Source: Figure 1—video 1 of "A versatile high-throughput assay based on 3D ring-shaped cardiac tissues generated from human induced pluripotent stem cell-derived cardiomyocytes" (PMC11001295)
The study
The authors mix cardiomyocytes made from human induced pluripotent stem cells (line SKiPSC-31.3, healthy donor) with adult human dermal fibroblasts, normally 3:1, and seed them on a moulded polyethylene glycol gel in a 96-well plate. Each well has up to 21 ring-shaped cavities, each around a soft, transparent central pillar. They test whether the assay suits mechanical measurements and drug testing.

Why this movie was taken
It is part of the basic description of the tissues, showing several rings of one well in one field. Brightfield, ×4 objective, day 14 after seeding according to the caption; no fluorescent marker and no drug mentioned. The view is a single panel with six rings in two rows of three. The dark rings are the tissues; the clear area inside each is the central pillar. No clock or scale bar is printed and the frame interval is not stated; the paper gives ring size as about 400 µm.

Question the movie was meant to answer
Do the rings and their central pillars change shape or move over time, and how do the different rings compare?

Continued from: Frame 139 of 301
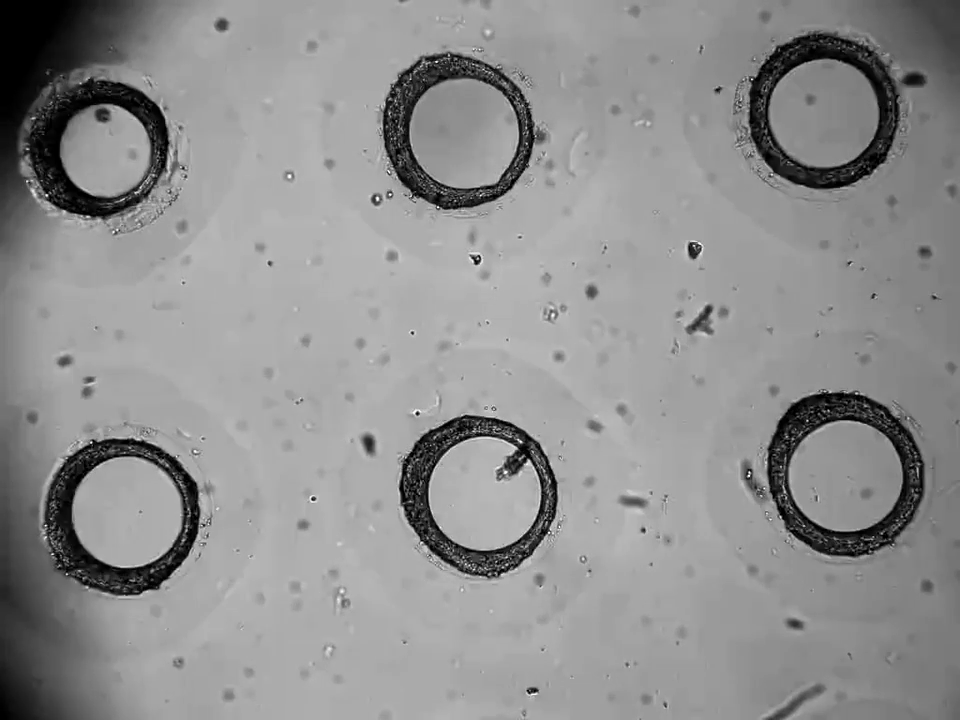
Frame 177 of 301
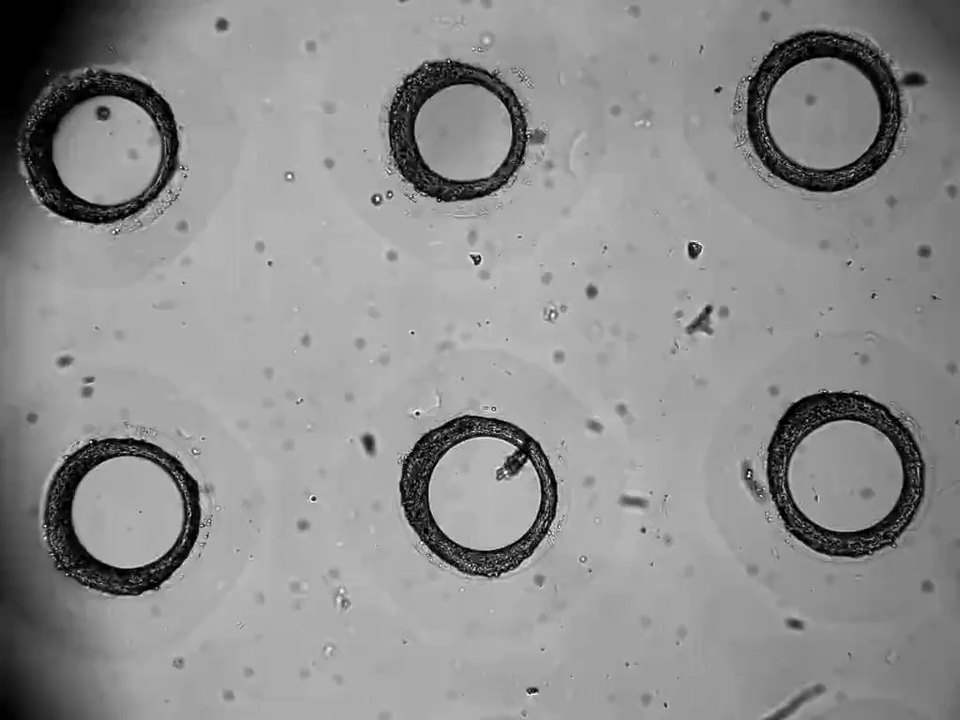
The lower-middle tissue fires its delayed third beat as the upper-left one ends its own. Its muscle starts shortening around frame 140, narrows the pillar by about 17% and holds through frame 152. That puts it some seven frames behind the upper-left ring and gives an interval of about 65 frames, against about 60 for the upper-left. The delay carries into relaxation: the upper-left pillar widens mainly between frames 144 and 154, the lower-middle one between 152 and 164. Whole contraction cycles are therefore shifting apart, which strengthens the case for separate pacemakers. Calcium removal and cross-bridge detachment probably set each recoil, with the gel re-stretching the band.

The upper-right pillar widens a further 3% or so as its recoil finishes. The upper-middle muscle rests until about frame 172, then contracts, its pillar about 14% narrower by frame 177, again after an interval of about 63 frames. Both lower outer tissues remain at rest, with their next beats just due if their rhythms hold.

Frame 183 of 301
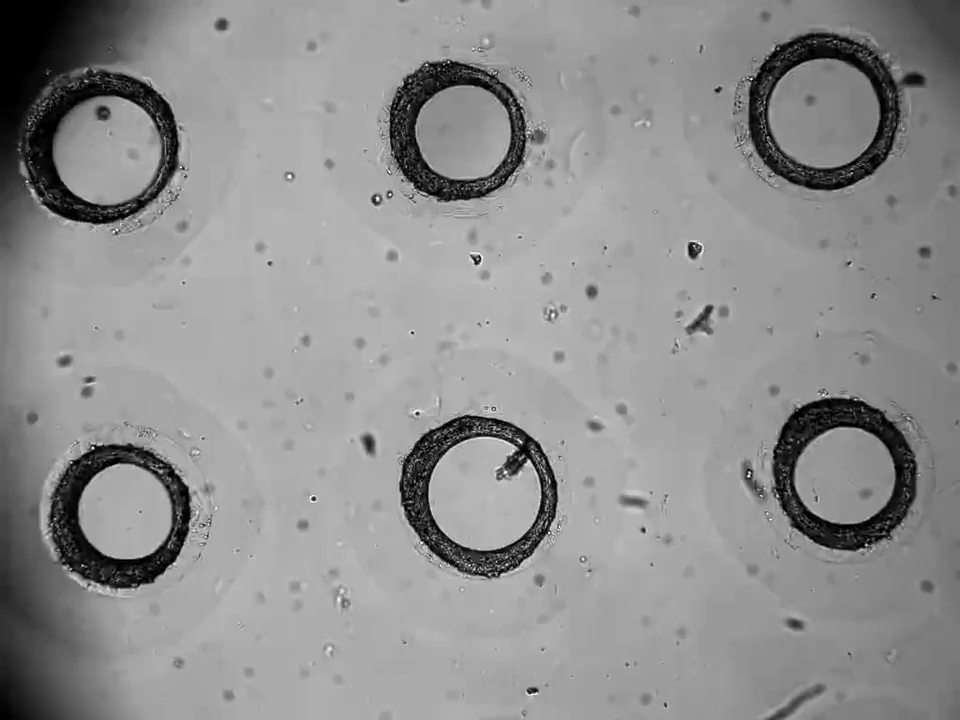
Both lower outer tissues fire their third observed onset, and their order has now reversed. The lower-left muscle starts shortening around frame 179, the lower-right under a frame later, each about 64 frames after its last onset. The lower-right led by about two frames on the first of these beats and tied on the second. Two uncoupled pacemakers of slightly different period would drift through coincidence like this, but so small a change could equally be beat-to-beat variation, and one-frame differences are near the timing limit.

By frame 183 the lower-left pillar is about 16% narrower and the lower-right about 14%, possibly still shortening. The lower-left thin flank again moves about twice as far as its thick one, so this asymmetry is repeatable and probably mechanical.

The upper-right band appears to be just beginning its beat, with its outer edge drawn slightly inward, about 62–63 frames after its last onset. The upper-middle pillar narrows only a few percent more, near peak; the upper-left and lower-middle tissues rest.

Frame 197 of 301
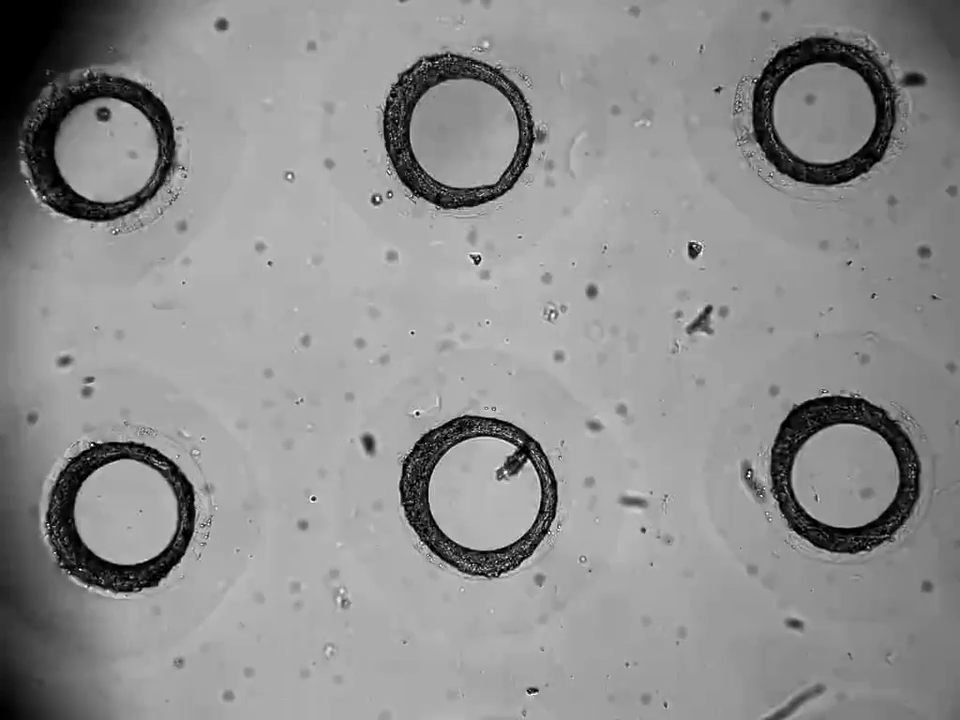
The upper-right tissue completes the shortening that was just beginning at frame 183, while the three tissues that were contracting let go. Its muscle squeezes the pillar to roughly 16% below its resting diameter by about frames 188–190, holds it to about frame 193, and has begun to re-lengthen by frame 197. That onset, about 62–63 frames after the last, keeps its rhythm steady, and its loose fringe again stays behind.

The upper-middle pillar re-expands by about 17% from around frame 184. The lower-left and lower-right pillars first finish closing to about 17% below rest, then reopen from about frame 190, each regaining some 12–13%. Both remain below their resting width, so their muscle is still being re-stretched, probably as calcium falls and the last cross-bridges detach.

The upper-left tissue starts its fourth beat around frame 196, about 62 frames after the third; its pillar is only some 5% narrower, so shortening is probably under way. The lower-middle tissue still rests. The upper-left therefore leads again, as two separate pacemakers with slightly different periods would predict.

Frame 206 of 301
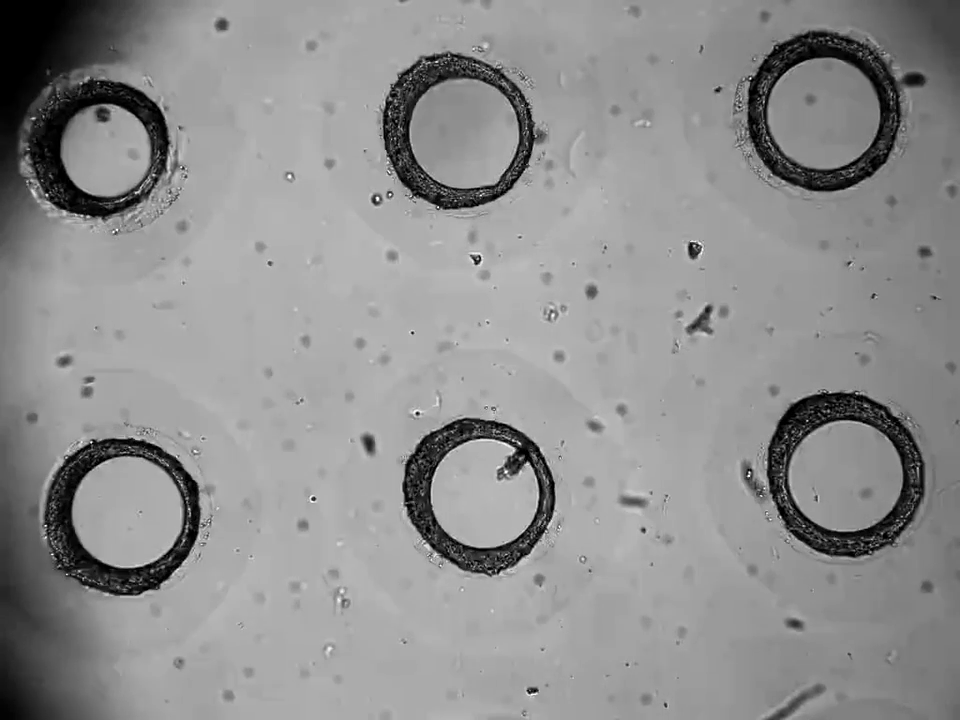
The lower-middle tissue starts its fourth beat while the upper-left one is still contracted. The upper-left muscle finishes most of its shortening by about frames 201–203, narrowing its pillar a further 12% or so, then holds it while the loose fringe again stays outside. The lower-middle band is drawn inward only at about frames 205–206, its pillar just 4% or so narrower, so this is probably the onset. Its lag is now about 8–11 frames, up from near zero on the first beat. That gradual separation favours independent pacemakers of slightly different period over tight coupling.

The upper-right tissue relaxes, its pillar widening by about 10% as the outer edge moves out. The lower-left and lower-right pillars regain another 5–7%, so their recoil was indeed unfinished. Falling calcium and cross-bridge detachment probably let the compressed gel re-stretch all three bands. The upper-middle tissue rests.

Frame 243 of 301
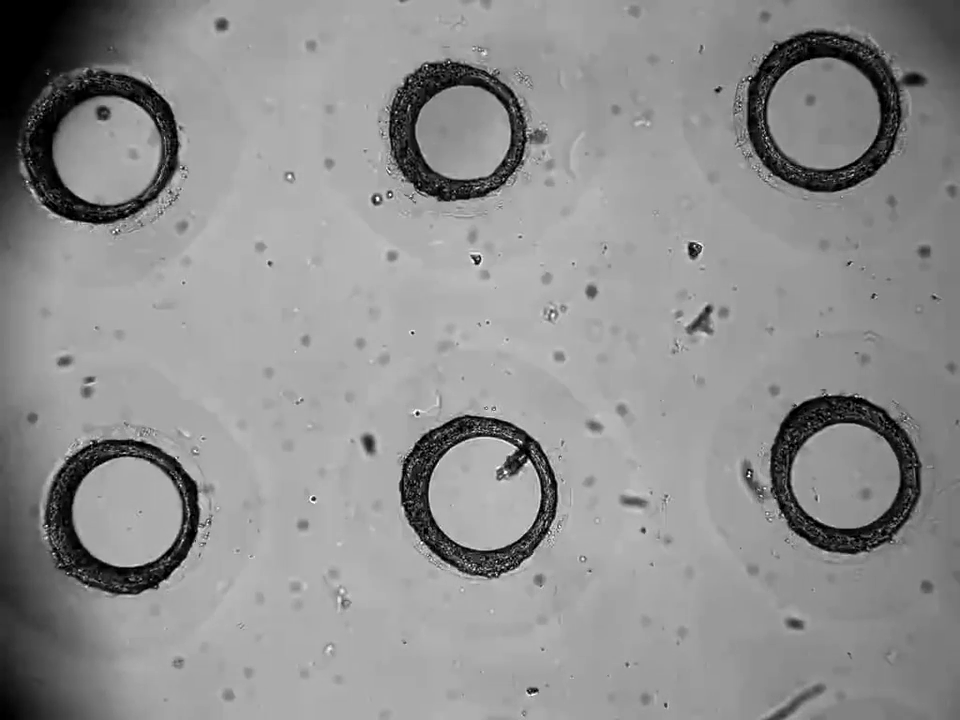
The upper-left and lower-middle tissues finish their fourth beat one after the other, keeping the stagger they began with. The upper-left pillar recovers between about frames 207 and 216, about 17% wider than before. Over that time the lower-middle muscle completes its shortening, narrowing its pillar a further 14% or so by about frame 212, then re-lengthens between frames 217 and 228. That confirms its onset near frame 206 and fits separate pacing. Both recoils probably follow calcium removal and cross-bridge detachment.

The upper-middle tissue rests until about frame 236, then contracts, its pillar about 15% narrower by frame 243, again about 64 frames after its last onset.

The lower-right tissue is starting its next beat, its pillar some 6% narrower, while the lower-left shows only the first inward pull. The lower-right therefore leads by about a frame after trailing slightly on the previous beat. Beat-to-beat variation explains this swap of order better than a steady drift, and weak coupling is not excluded. The upper-right tissue rests.

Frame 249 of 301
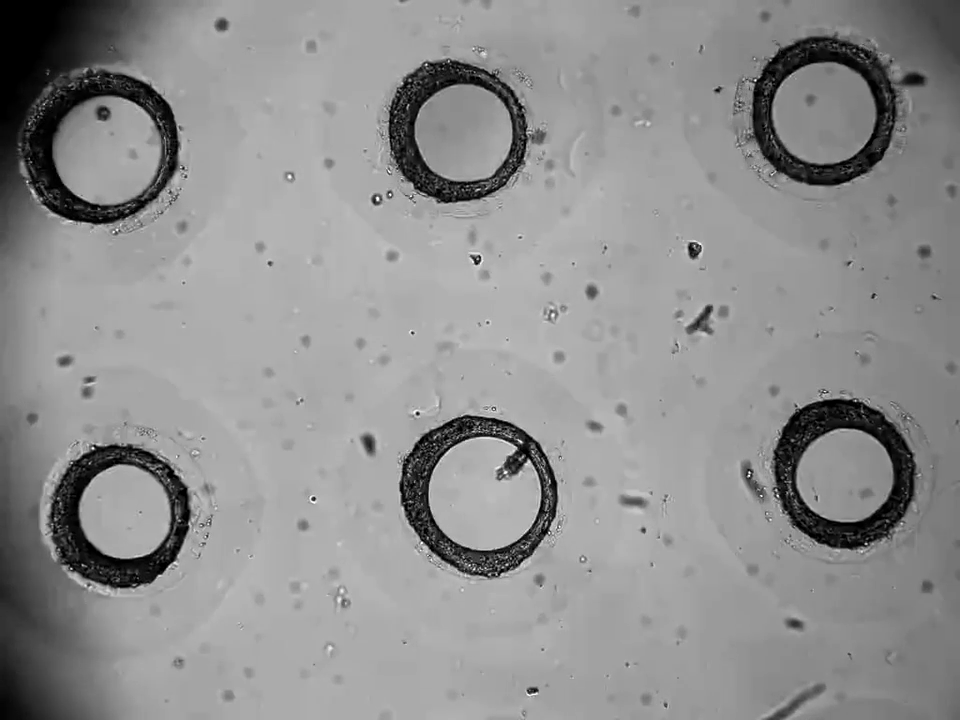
Both lower outer tissues complete the shortening they had begun, and the upper-right tissue fires its next beat. The lower-left pillar narrows progressively, by about 16% in all, with most of the change done by frame 247. That several-frame squeeze is consistent with cross-bridges recruiting as calcium rises. Its thin flank again moves in about twice as far as its thick one, while the loose fringe stays behind. The lower-right muscle, about a frame ahead, narrows its pillar a further 12% or so. The two have now led, tied, trailed and led again, which fits small beat-to-beat variation around similar intervals.

The upper-right tissue stays wide until about frame 246–247, then shortens quickly. Its pillar is roughly 9% narrower by frame 249, probably not yet at peak. That interval is about 64 frames, slightly longer than its earlier 62–63, so its pacemaker also varies a little.

The upper-middle muscle passes its peak and begins to let go, its pillar about 3% wider by frame 249. The upper-left and lower-middle tissues rest.

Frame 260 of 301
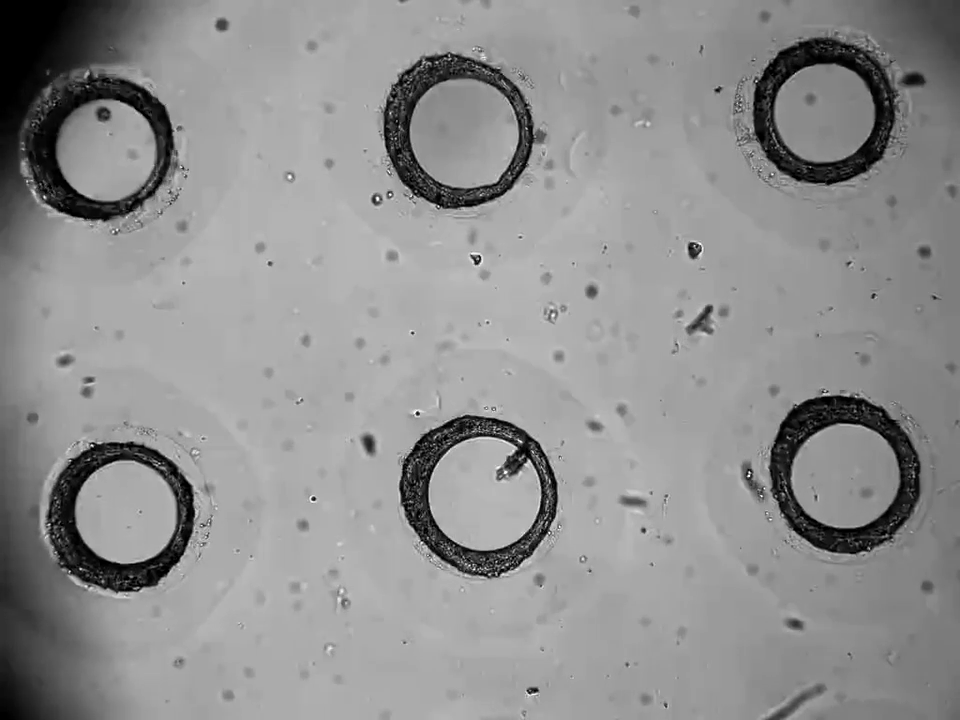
The three tissues that were contracting let go, and the upper-left one fires its fifth beat. The upper-middle pillar opens first, already moving by about frame 249, and ends some 14% wider. The lower-right follows around frame 253–254 and the lower-left about a frame later, regaining about 13% and 11% by frame 260. This order repeats the one in which they contracted, and each stayed squeezed for about the same time, so the difference comes from when they fired rather than from how long they hold. Calcium removal and cross-bridge detachment probably let the squeezed gel stretch all three bands, with both lower recoils unfinished.

The upper-right muscle narrows its pillar a further 8% or so, so it had not peaked at frame 249; it stays contracted until about frame 258 and is just starting to re-lengthen. The upper-left stays fully relaxed until about frame 258, then pulls its pillar in by about 7% by frame 260, probably still shortening, after an interval of roughly 62 frames. The lower-middle tissue rests, so the upper-left leads again.

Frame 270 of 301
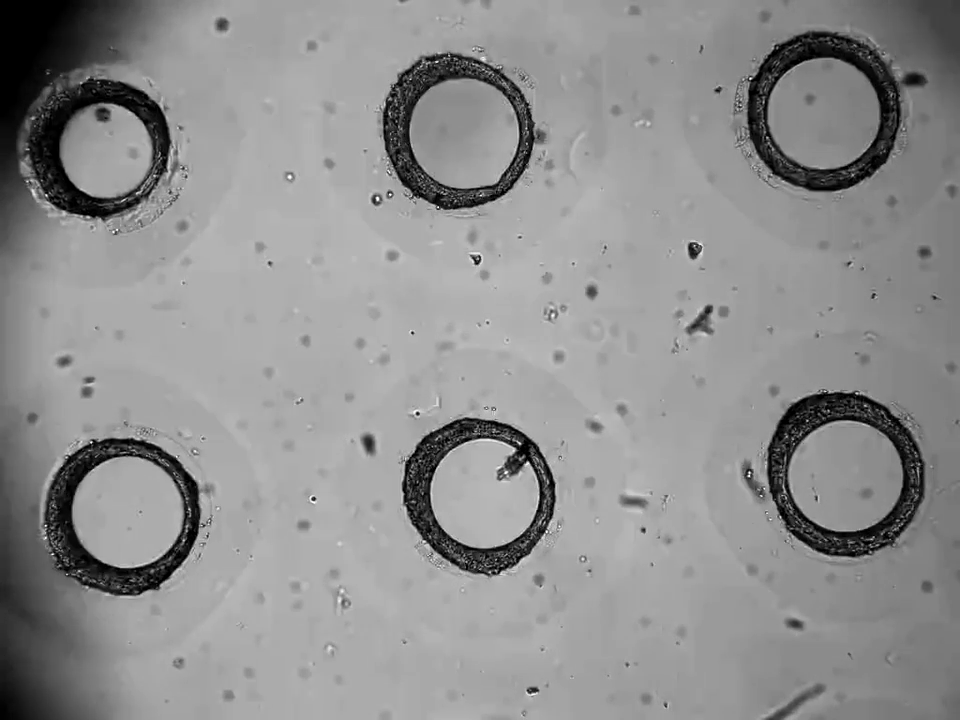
The lower-middle tissue begins its fifth beat just as the upper-right one finishes relaxing. The lower-middle band stays wide until about frame 268, then is drawn inward, its pillar some 4% narrower by frame 270, about 64 frames after its last onset. It now trails the upper-left tissue by about 11 frames, so the separation from their shared first beat persists and is still growing slowly, as two similar but unlinked pacemakers would allow.

The upper-left muscle completes most of its shortening by about frame 264, its pillar a further 9–10% narrower, then holds until about frame 268 and is just beginning to re-lengthen.

The upper-right pillar widens by about 13%, largely by frame 268, as the band slides back out toward its loose fringe. The lower-left pillar regains another 8% or so and the lower-right about 6%, completing their recoil. The lower-left thin flank travels about twice as far outward as the thick one, so its asymmetry appears in re-lengthening too, supporting a mechanical cause. The upper-middle tissue rests.

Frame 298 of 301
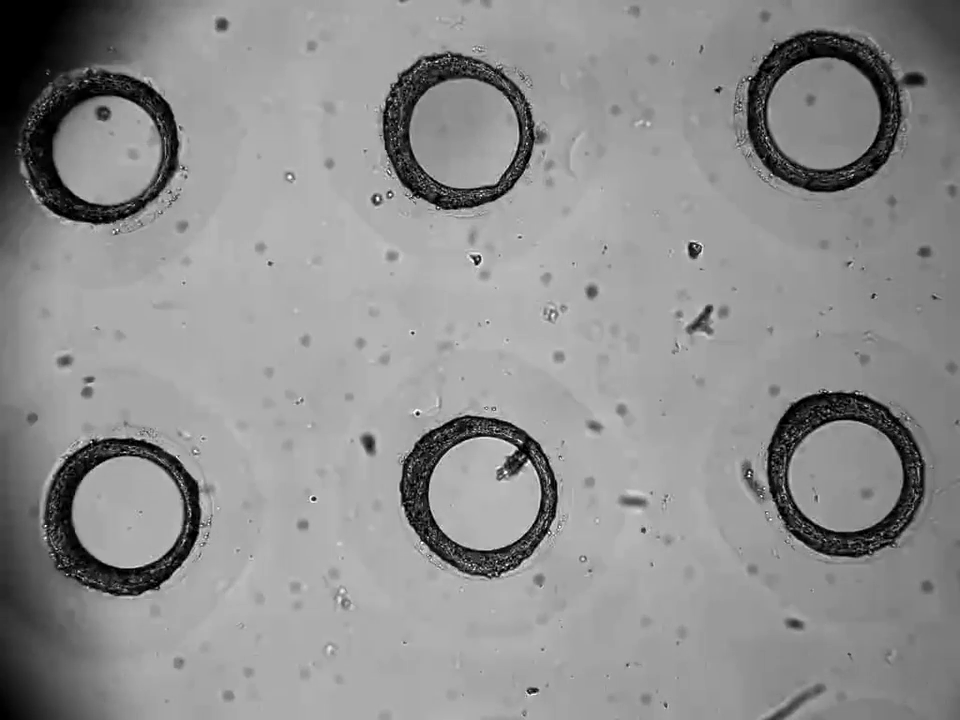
The lower-middle tissue completes its fifth beat and the upper-left one ends its own, leaving all six muscles relaxed. The lower-middle pillar is about 16–17% narrower by frame 275, stays squeezed through frame 279, then widens mainly between frames 281 and 293. Both flanks move inward by similar amounts, unlike in the lower-left ring, and the loose fringe stays behind. The upper-left pillar opens earlier, mostly between frames 270 and 279, by about 15%. Its lead is a frame or so longer at relaxation than at onset, because the lower-middle muscle holds its squeeze slightly longer, as on earlier beats. Calcium removal and cross-bridge detachment probably let the gel re-stretch each band.

The other four tissues rest, the upper-right after a slight final widening; the upper-middle's next beat is nearly due.

Across the movie, each ring repeatedly squeezes its elastic pillar at a similar interval, with shifting phases that favour separate pacemakers, and without visible tearing or progressive shrinkage.

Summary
Each ring is a closed band of cardiomyocytes and fibroblasts that shortens around an elastic gel pillar. Action potentials and calcium probably trigger the shortening; the squeezed gel re-stretches the band as cross-bridges detach. All six tissues beat repeatedly, apparently without external pacing, as iPSC-derived cardiomyocytes are known to do (PMC5808345). Pillar diameter falls by about 15–17% in every ring, mostly within four to five frames, stays low briefly, then recovers over about nine to twelve frames.

Beats start around these frames: upper-left and lower-middle near 11; upper-middle near 47; lower-right and lower-left near 51–52; upper-right near 57. Each then repeats every 60–65 frames. The upper-left tissue, the fastest at about 62 frames, contracts again near 73, 134, 196 and 258, while the lower-middle, the slowest at about 65, follows with a lag that grows from near zero to about 2, 7, 9 and 11 frames. All six tissues are relaxed at frame 298, without visible tearing or progressive shrinkage: resting and squeezed diameters stay the same from beat to beat. Without a frame interval, beat rates in seconds cannot be given.

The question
Yes: muscle and pillar move together in all six rings. In the frames shown, the upper-left pillar is squeezed at 139 and 206 and open at 70 and 298; the lower-left is squeezed at frame 1 and open at 139. The inner and outer edges both move inward, so this is contraction, and stationary surroundings exclude stage drift. Rings share similar intervals and nearly the same squeeze depth, but differ in phase, wall thickness and, modestly, in how long they stay squeezed. The movie answers shape change and movement clearly, and the comparison partly: only six rings and four or five beats each, without force, calcium or calibrated time. Independent pacing is favoured, not proven.

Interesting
1. The upper-left and lower-middle rings separate gradually, but the lower outer pair stay within about two frames, swapping order. Separate pacemakers with similar rates explain both. Weak coupling of the outer pair remains possible but unlikely, since the lower-middle ring lies between them and beats at another phase. In other work, cardiomyocyte clusters brought into contact synchronise and regain their own intervals when separated (PMC8178324). Confidence is moderate. Longer recordings, pacing by light of one ring expressing an opsin, or comparing rings in separate wells would test this.

2. The lower-left thin flank moves about twice as far as the thick one, and the upper-left ring shows a similar, weaker bias, yet the unevenly thick lower-middle ring moves almost symmetrically. Thickness alone therefore may not explain it; local adhesion or gel stiffness could. The motion is repeatable, the cause uncertain. Strain mapping, gel indentation and staining for sarcomeres and fibroblasts would help.

3. Each ring keeps a fairly constant contraction time. The lower-middle stays at least half squeezed for about 15–16 frames on every beat and recoils slowly, while the upper-middle and upper-right manage about 13; the lower outer pair are alike at 14–15. The lower-middle's action potential or calcium transient may last longer, or its mechanics may differ. The difference is repeatable but small, and its cause is unknown. Simultaneous voltage and calcium imaging under matched pacing would separate these.

